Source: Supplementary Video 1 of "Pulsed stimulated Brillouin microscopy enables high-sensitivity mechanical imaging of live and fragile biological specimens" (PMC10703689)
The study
The authors build a microscope that probes mechanical properties without labels or contact. Two laser beams meet in the sample from opposite sides, and the frequency shift from their interaction with sound waves (Brillouin shift, BS) is measured point by point. They pulse the beams and test the method on cells, organoids, zebrafish larvae, mouse embryos and worms.

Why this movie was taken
It is the time-lapse test on a developing wild-type (N2) C. elegans embryo, unlabelled, slightly compressed on an agarose pad, at about 27 mW average laser power. Left: Brillouin shift map of one plane, colour scale 5.0 GHz (blue) to 6.0 GHz (dark red); the shift is used as an indicator of mechanical properties. Right: brightfield image. Top right is anterior, bottom left posterior, right ventral, left dorsal. Filming starts at about 300 min post-fertilization (late 'ball' stage). One map takes about 4.8 min; maps are 13 min apart; the printed clock runs from 0 to 182 min. Scale bar 10 µm.

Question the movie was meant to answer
How is the Brillouin shift distributed across the embryo, does it change over time, and how does the embryo develop during repeated imaging?

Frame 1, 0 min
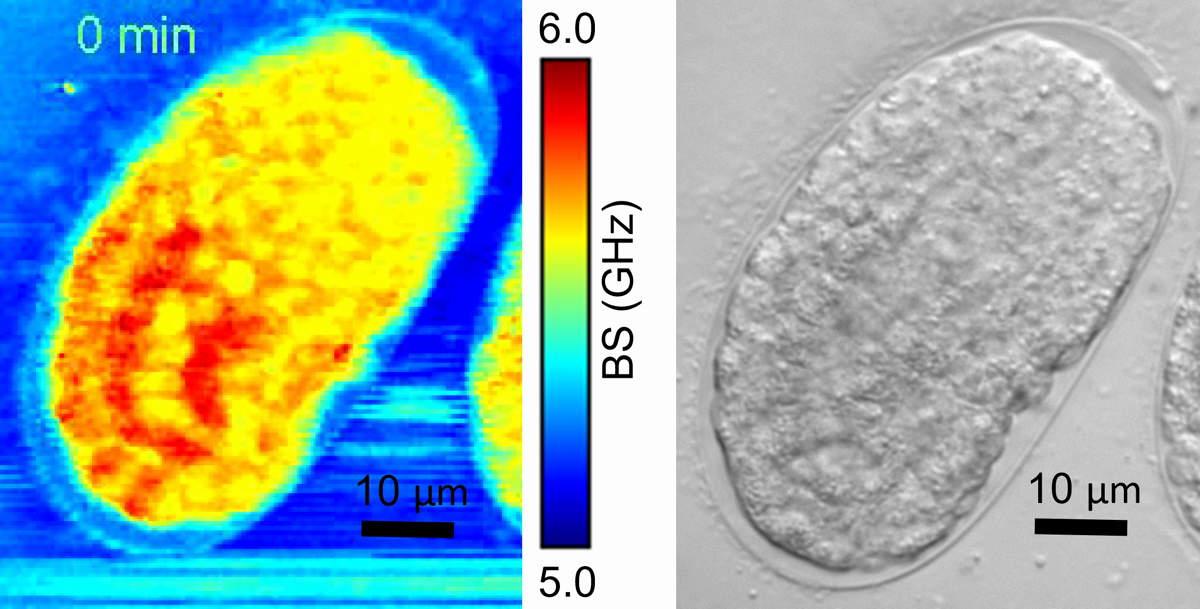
A *C. elegans* embryo develops inside a stiff eggshell, with perivitelline fluid filling the gap around its cells. By about 300 min after fertilization, gastrulation has placed the gut and muscle precursors inside and most divisions are finished. In the normal sequence, the dorsal epidermis then intercalates, epidermal sheets close over the ventral side, and actomyosin contraction squeezes the ball into a worm. The experiment asks whether the tissues differ mechanically through this period and whether the embryo tolerates repeated mapping. The Brillouin shift reflects longitudinal modulus, but also density and refractive index, so it is not a direct reading of stiffness.

The embryo is still a compact, unelongated mass, with a shallow ventral notch where rounded cells bulge into the fluid, consistent with a ventral surface not yet smoothed by enclosure. Its cells stand well above the surrounding fluid in shift. The anterior, largely future head, is fairly uniform, whereas the posterior interior carries the highest shifts, in bands around rounder, lower-shift spots. These bands are probably intestinal precursors, whose cytoplasm is rich in yolk and gut granules, and the spots may be their nuclei; without a lineage marker, this remains a guess. The posterior dorsal margin is also raised.

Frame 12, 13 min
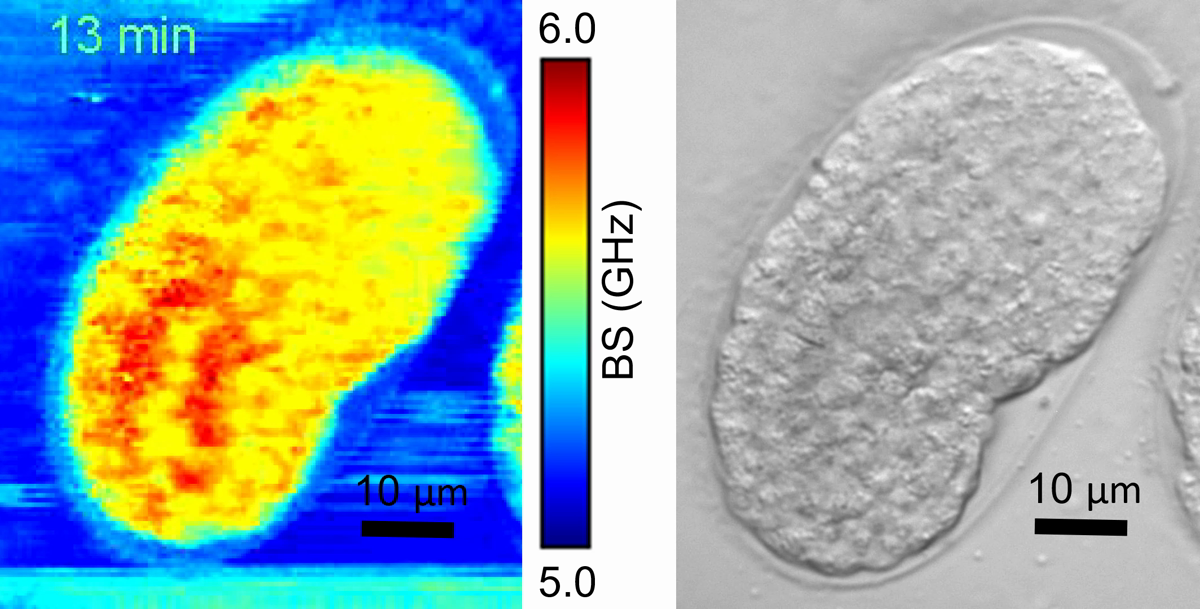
The embryo is passing from ball to bean shape as its ventral side folds inward. The shallow notch has become a distinct cleft separating a broad anterior from a narrower posterior lobe, and fluid fills the widened space between the cleft and the eggshell. The bulging ventral cells now lie within a smoother contour, which fits epidermal sheets advancing or closing over them. Actomyosin tension across that sheet probably helps draw the ventral surface in, but neither cell borders nor myosin are visible, and a slight roll of the embryo could exaggerate the cleft.

The mechanical pattern largely persists: the anterior remains more uniform, and the highest shifts stay in the posterior interior, as two roughly lengthwise bands with a lower-shift strip between them. Gut cytoplasm on either side of a line of nuclei could give this pattern, since other work finds gut granules already present by the bean stage (PMC13617980), but without a marker this is a guess and a small change of plane could also reshape the bands. The raised posterior dorsal rim has weakened. Continued shaping shows that the first mapping did not stop morphogenesis.

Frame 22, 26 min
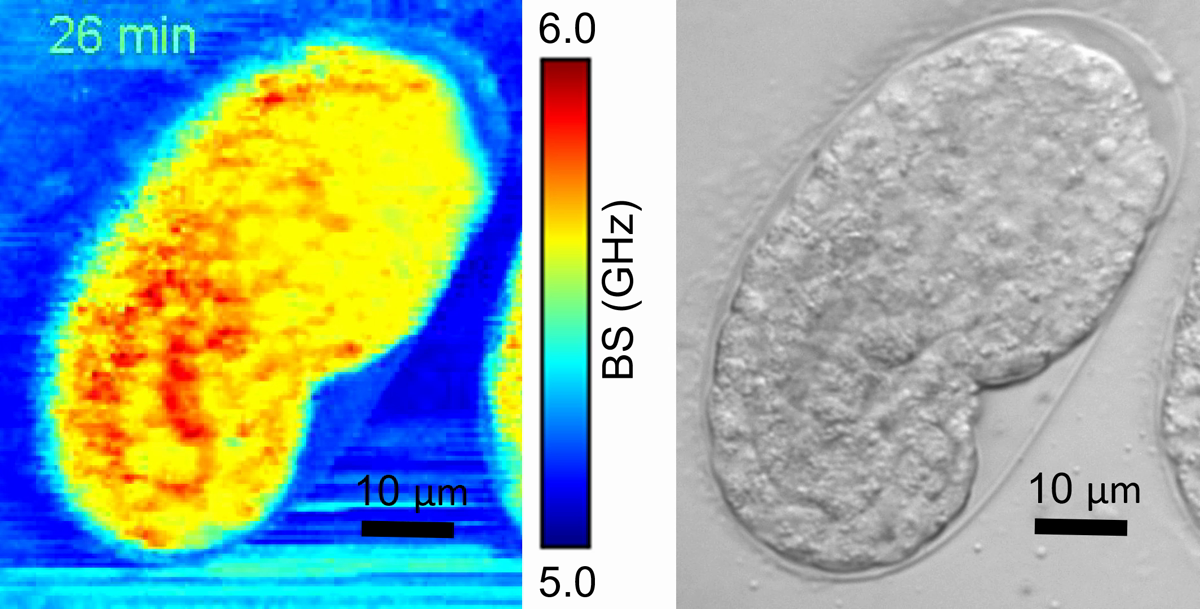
The embryo is moving from bean toward comma shape: the ventral cleft has cut deeper and sharper, and the posterior lobe now curls ventrally as a blunt tail. An internal boundary running inward from the cleft suggests tissue is folding there, rather than only surface cells shifting. From other work, early elongation follows ventral enclosure, when myosin contraction, strongest in the lateral seam epidermis, squeezes the body circumference. Because the eggshell limits straight lengthening, the tail bends. That drive is probably just starting here, since the body has barely narrowed.

The head has drawn back from the anterior eggshell, leaving more fluid there, and rounded cells with a small indentation mark its ventral-anterior edge, possibly where head coverage is incomplete.

The highest shifts remain posterior, but the inner band is now thinner and curved with the bending body. This supports an internal tissue such as gut, though a plane change remains possible. The head's ventral side stays more uniform than its dorsal side. Morphogenesis continues through repeated mapping.

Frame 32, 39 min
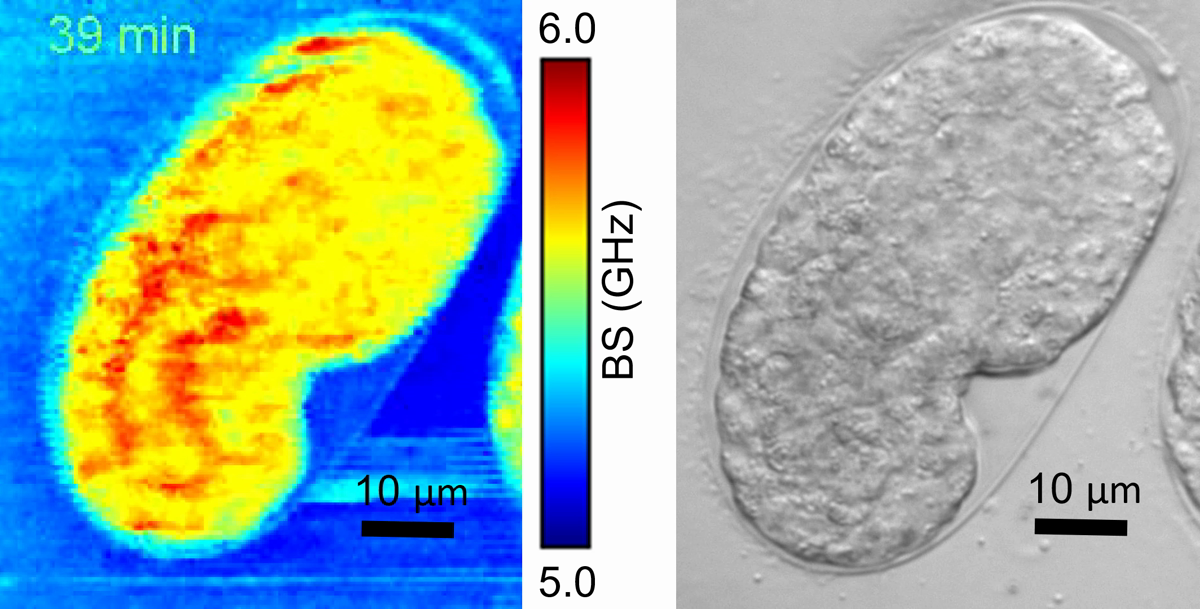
The embryo has settled into a comma shape and is beginning to lengthen. The head has advanced into part of the fluid-filled gap at its anterior end, while the dorsal surface has pulled away from the eggshell along much of the trunk. Longer and slightly slimmer fits circumferential squeezing by epidermal actomyosin, though a small roll could also open the dorsal gap. The head's ventral-anterior edge is not yet smooth: a short, sharp fissure now cuts inward there. It may be a gap still to be covered by head epidermis or an infolding near the future mouth; one plane cannot tell. The cleft is only modestly sharper.

The posterior high-shift material still runs as two lengthwise bands with a lower-shift strip between. In a side view, left and right gut rows would largely overlap, so the bands are unlikely to be those two rows. They may be granule-rich gut cytoplasm flanking nuclei, which in polarized gut cells lie near the midline; or the dorsal band could be another tissue. The anterior dorsal rim also shows higher shift, of uncertain origin.

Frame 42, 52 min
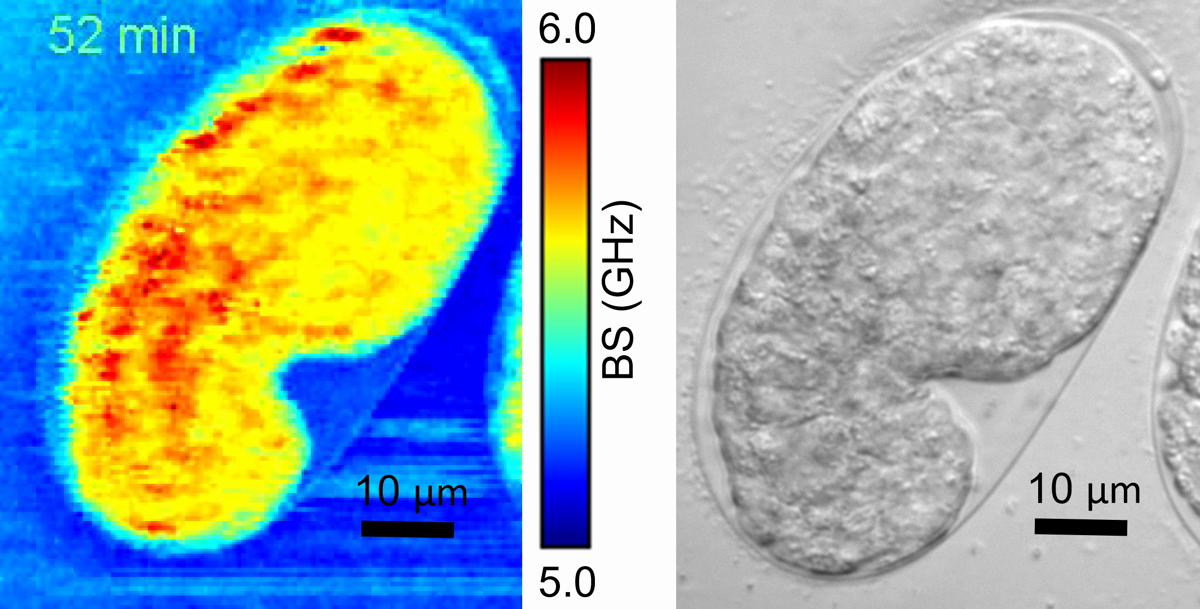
The embryo is deepening its comma bend as early elongation proceeds. The ventral cleft reaches farther into the body, and the tail lobe now curls toward the head as a more distinct tip, while the posterior dorsal surface stands farther from the eggshell. Continued circumferential squeezing by the epidermis, with the shell forcing the lengthening body to fold, would explain this.

The fissure at the head's anterior-ventral edge is gone and the outline there is smooth, which fits epidermis finishing its cover, though a focus change could also hide it.

The anterior dorsal rim now carries a more continuous line of high shift, possibly dorsal epidermis or tissue just beneath it. In the mid-trunk, the two bands have become patchier and less separate, perhaps as gut cells rearrange, but a plane change or line-to-line scan jitter could break them up too. The ventral head remains the most uniform.

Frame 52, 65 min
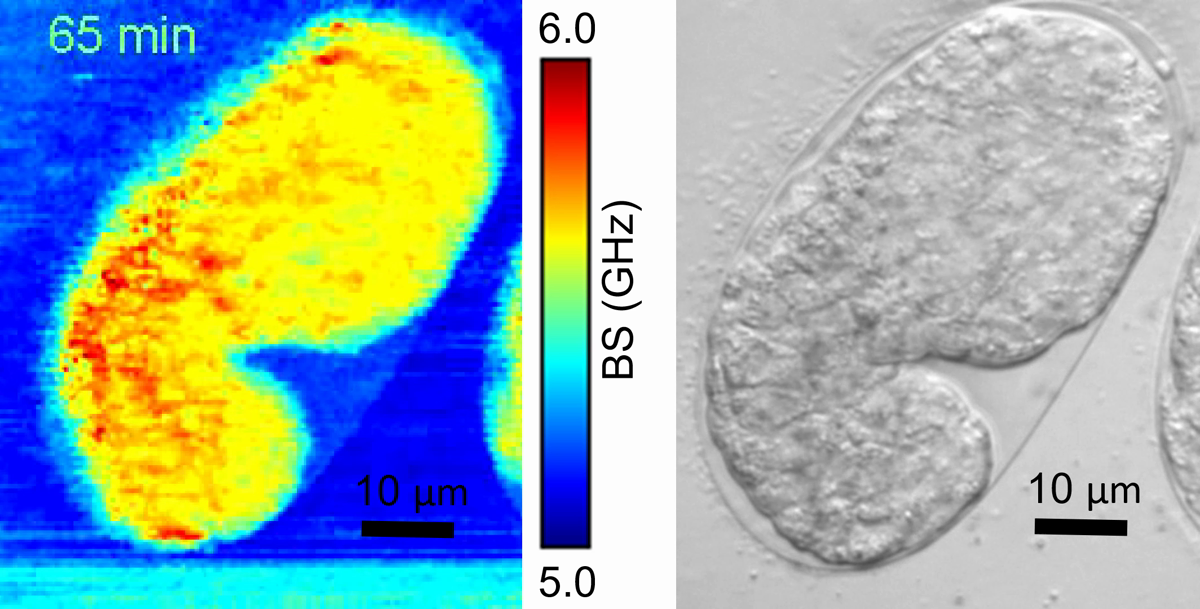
The embryo is folding further toward the 1.5-fold stage as its lengthening body bends inside the shell. The ventral cleft has become a long, narrow slit, and the rounder tail lobe has pushed ventrally and toward the head. The outer side of the trunk bend now presses against the eggshell, while fluid has opened behind the dorsal side of the tail. So the dorsal gap is being redistributed rather than steadily widening, as expected if epidermal squeezing lengthens a body that the shell forces to buckle. A slight roll may contribute.

The highest shifts now follow the outer, dorsal side of the bend, and the two bands have largely merged into a speckled zone. The anterior dorsal line has mostly faded, which weakens my suggestion that it marked a stable epidermal layer. Tissue rearrangement or a plane change could explain both. The surrounding medium also reads lower, so a measurement offset may account for part of any overall drop. Vigorous folding continues despite repeated mapping.

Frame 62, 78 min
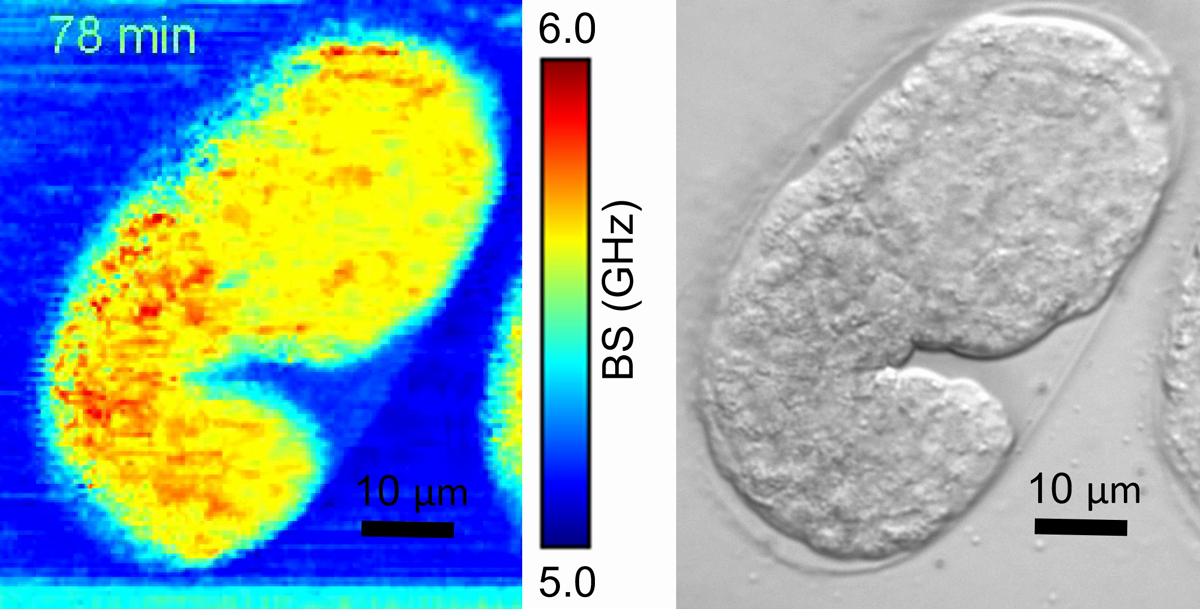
The embryo is approaching the 1.5-fold stage. Its tail lobe has changed from a rounded end into a tapered one, with a tip that reaches toward the ventral eggshell, and the ventral fold cuts farther into the trunk in the shift map. The head has withdrawn slightly from the anterior shell, and its dorsal side and the anterior trunk now stand clear of the shell, while the outer bend is pressed outward and takes up some of the dorsal fluid gap. This fits a body squeezed around its circumference by epidermal actomyosin and lengthening against a fixed shell, though the changed focus means a roll or tilt could contribute.

The highest shifts stay in the outer bend, which supports a difference belonging to that tissue, possibly granule-rich gut, over a passing fluctuation. The head is more uniform, having lost much of its dorsal elevation. The high patch at the tail's posterior edge has gone, and a new streak lies at the head's front edge, so these thin marginal signals probably do not mark stable tissues.

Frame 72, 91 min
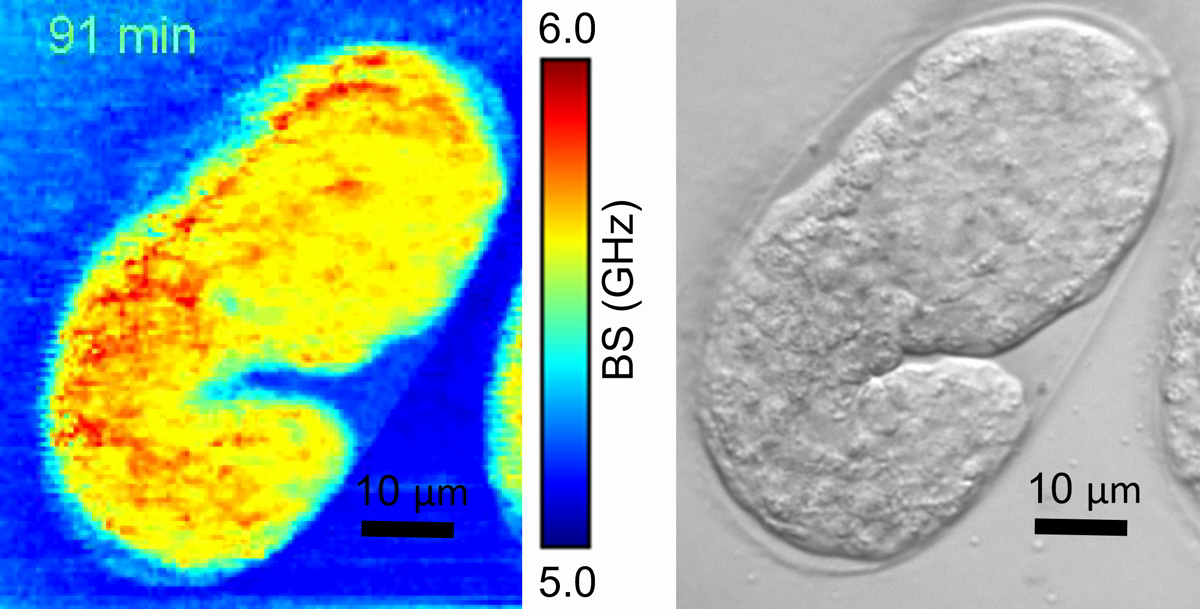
The embryo is around the 1.5-fold stage, and its tail is growing forward along the ventral side. The tail has lengthened into a blunter lobe nearing the ventral eggshell, and its upper surface has moved toward the head, narrowing the ventral fold to a slit. The scalloped surfaces facing the fold are now smoother, as expected if epidermal cells are under tension while actomyosin squeezes the circumference, though a focus change could contribute. The dorsal head and anterior trunk stand farther from the shell. A small notch has appeared at the head's front end, possibly near the future mouth.

High shift still fills the outer bend, again consistent with granule-rich gut. A thin line of high shift now runs from the dorsal head toward it, just inside the surface. Its return means I dismissed the dorsal line too readily: it may be a real dorsal tissue layer that drifts in and out of the mapped plane. The surrounding medium also reads higher beside the dorsal head, so small changes in absolute shift there are uncertain.

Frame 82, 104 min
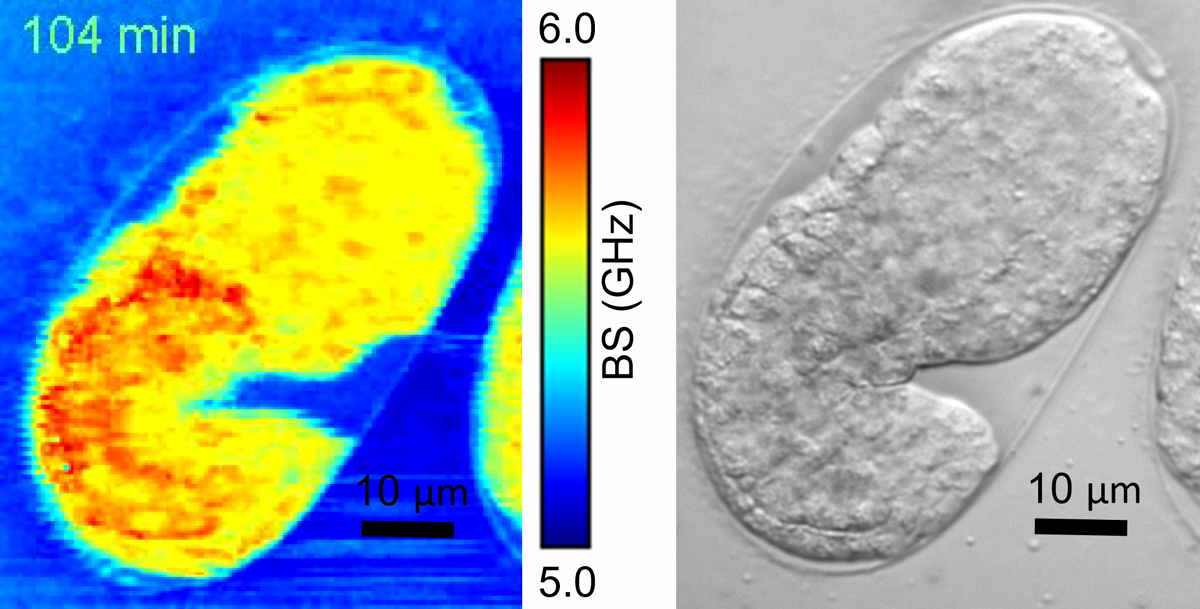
The embryo is still around the 1.5-fold stage, but its tail has slipped back rather than grown. The tip has become a taper against the ventral eggshell and lies roughly 6 µm farther from the head than at 91 min, so the outer part of the ventral fold has reopened into a fluid-filled wedge. A body that lengthens by epidermal squeezing should not retreat, so the body has more likely rolled, tilted or swung inside the shell; the sharper, changed optical section fits this. In the map the tail's edge facing the fold is stepped from line to line although brightfield shows it smooth, so the tail may also have moved during the scan. The dorsal head stands farther from the shell.

Blocky cells now line the dorsal trunk, and a boundary parallel to the tail's outer surface separates a thin layer from the interior. This layer may be epidermis, perhaps with muscle beneath. High shift forms a clearer C-shaped zone with a sharp front edge against the uniform head. That fits gut ending near the future pharynx, but its outermost part lies close enough to the surface to include the dorsal layer. The dorsal head line has faded again, so its identity remains unsettled.

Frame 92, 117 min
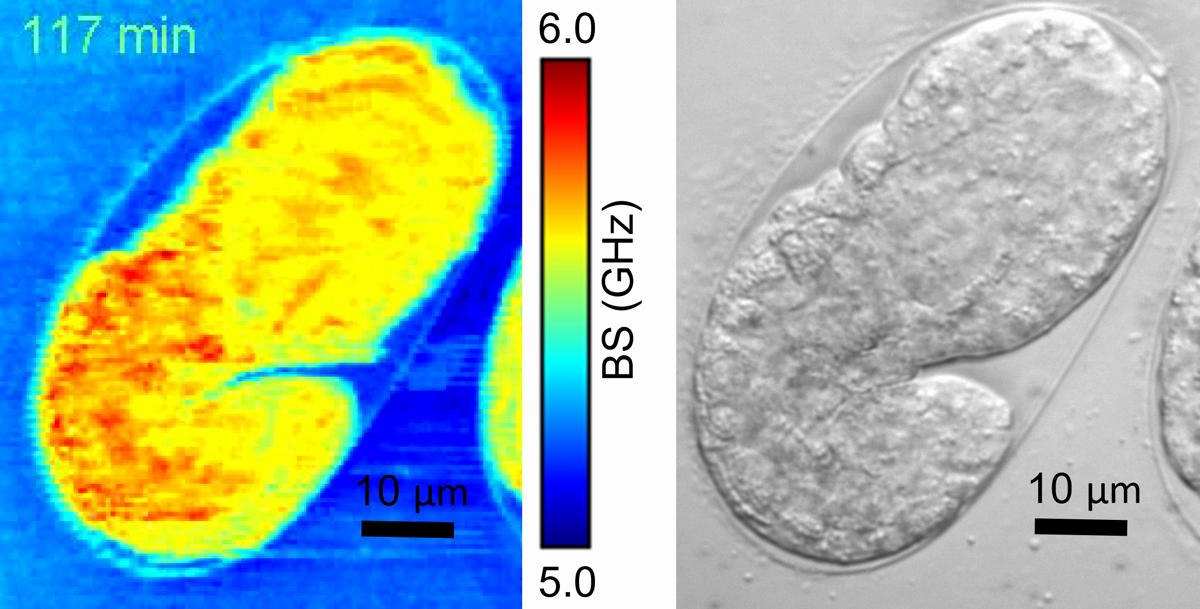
The embryo is still around the 1.5-fold stage, and its tail has swung partly back toward the head. The tip is blunter and has moved about 4 µm forward along the ventral eggshell, recovering much of the ground lost at 104 min without reaching its 91-min position. The ventral fold has narrowed to a slit in the shift map, and a step on its trunk-side wall has smoothed. Because this only restores an earlier position, a small roll or shift of posture explains it at least as well as renewed lengthening under epidermal squeezing.

On the dorsal side, the crease between head and trunk has deepened around a rounded, bulging cell. The surface may be buckling as the body bends, or a cell may be poorly held in the epidermis; one plane cannot separate these.

High shift stays in the outer bend, but the C-shaped zone has broken into patches with a less sharp front edge, so I gave that edge too much weight as a gut–pharynx boundary. Faint streaks now cross the head, perhaps from the developing pharynx, although scan jitter could contribute.

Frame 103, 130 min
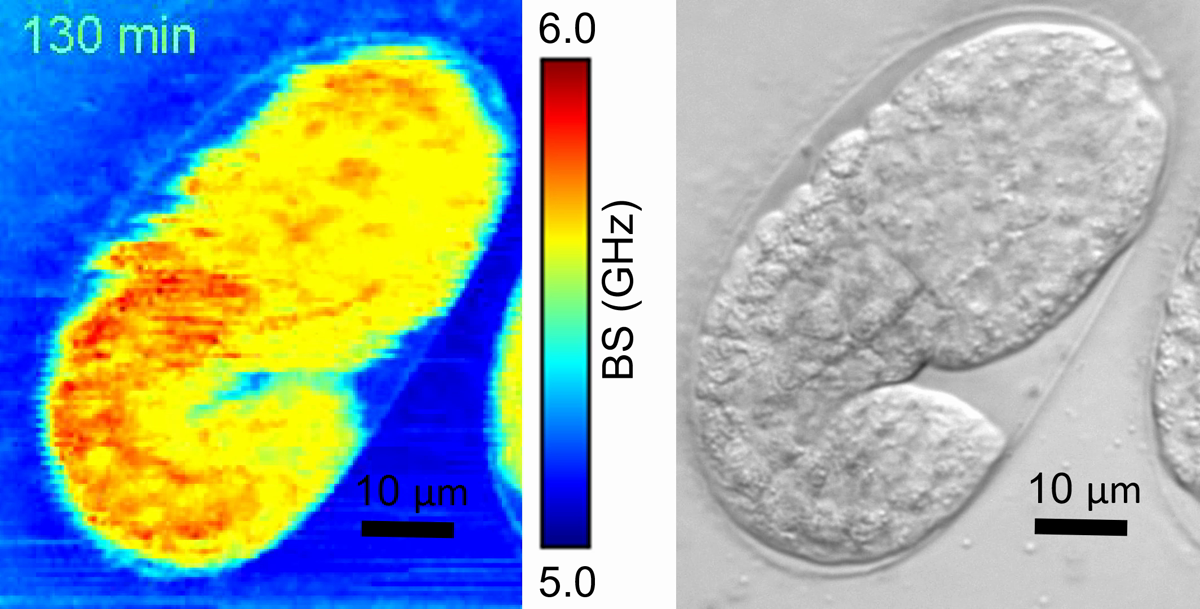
The embryo is still around the 1.5-fold stage, but it is probably starting to move. Its outline in the shift map has become serrated from line to line along the head and dorsal trunk, and the ventral fold is blurred to intermediate values although it is sharp in brightfield. In *C. elegans*, body-wall muscle begins twitching at about this age (roughly 430 min; PMC9448323), so small jerks during the scan could cause this; scan jitter remains an alternative.

The tail has not lengthened. Its tip has dropped back about 2 µm and is now a point against the ventral shell, the fold's outer part has reopened, and the trunk bulges above it. Internal texture in brightfield no longer resembles that at 117 min, so the body has probably rolled or tilted and a different section is in view. The shallower dorsal crease and less prominent bulging cell fit the same change of section.

A sharp oblique boundary now crosses the trunk near the fold, possibly a cell or organ edge brought into view. High shift again forms a more continuous C along the outer bend, supporting persistent regional tissue differences.

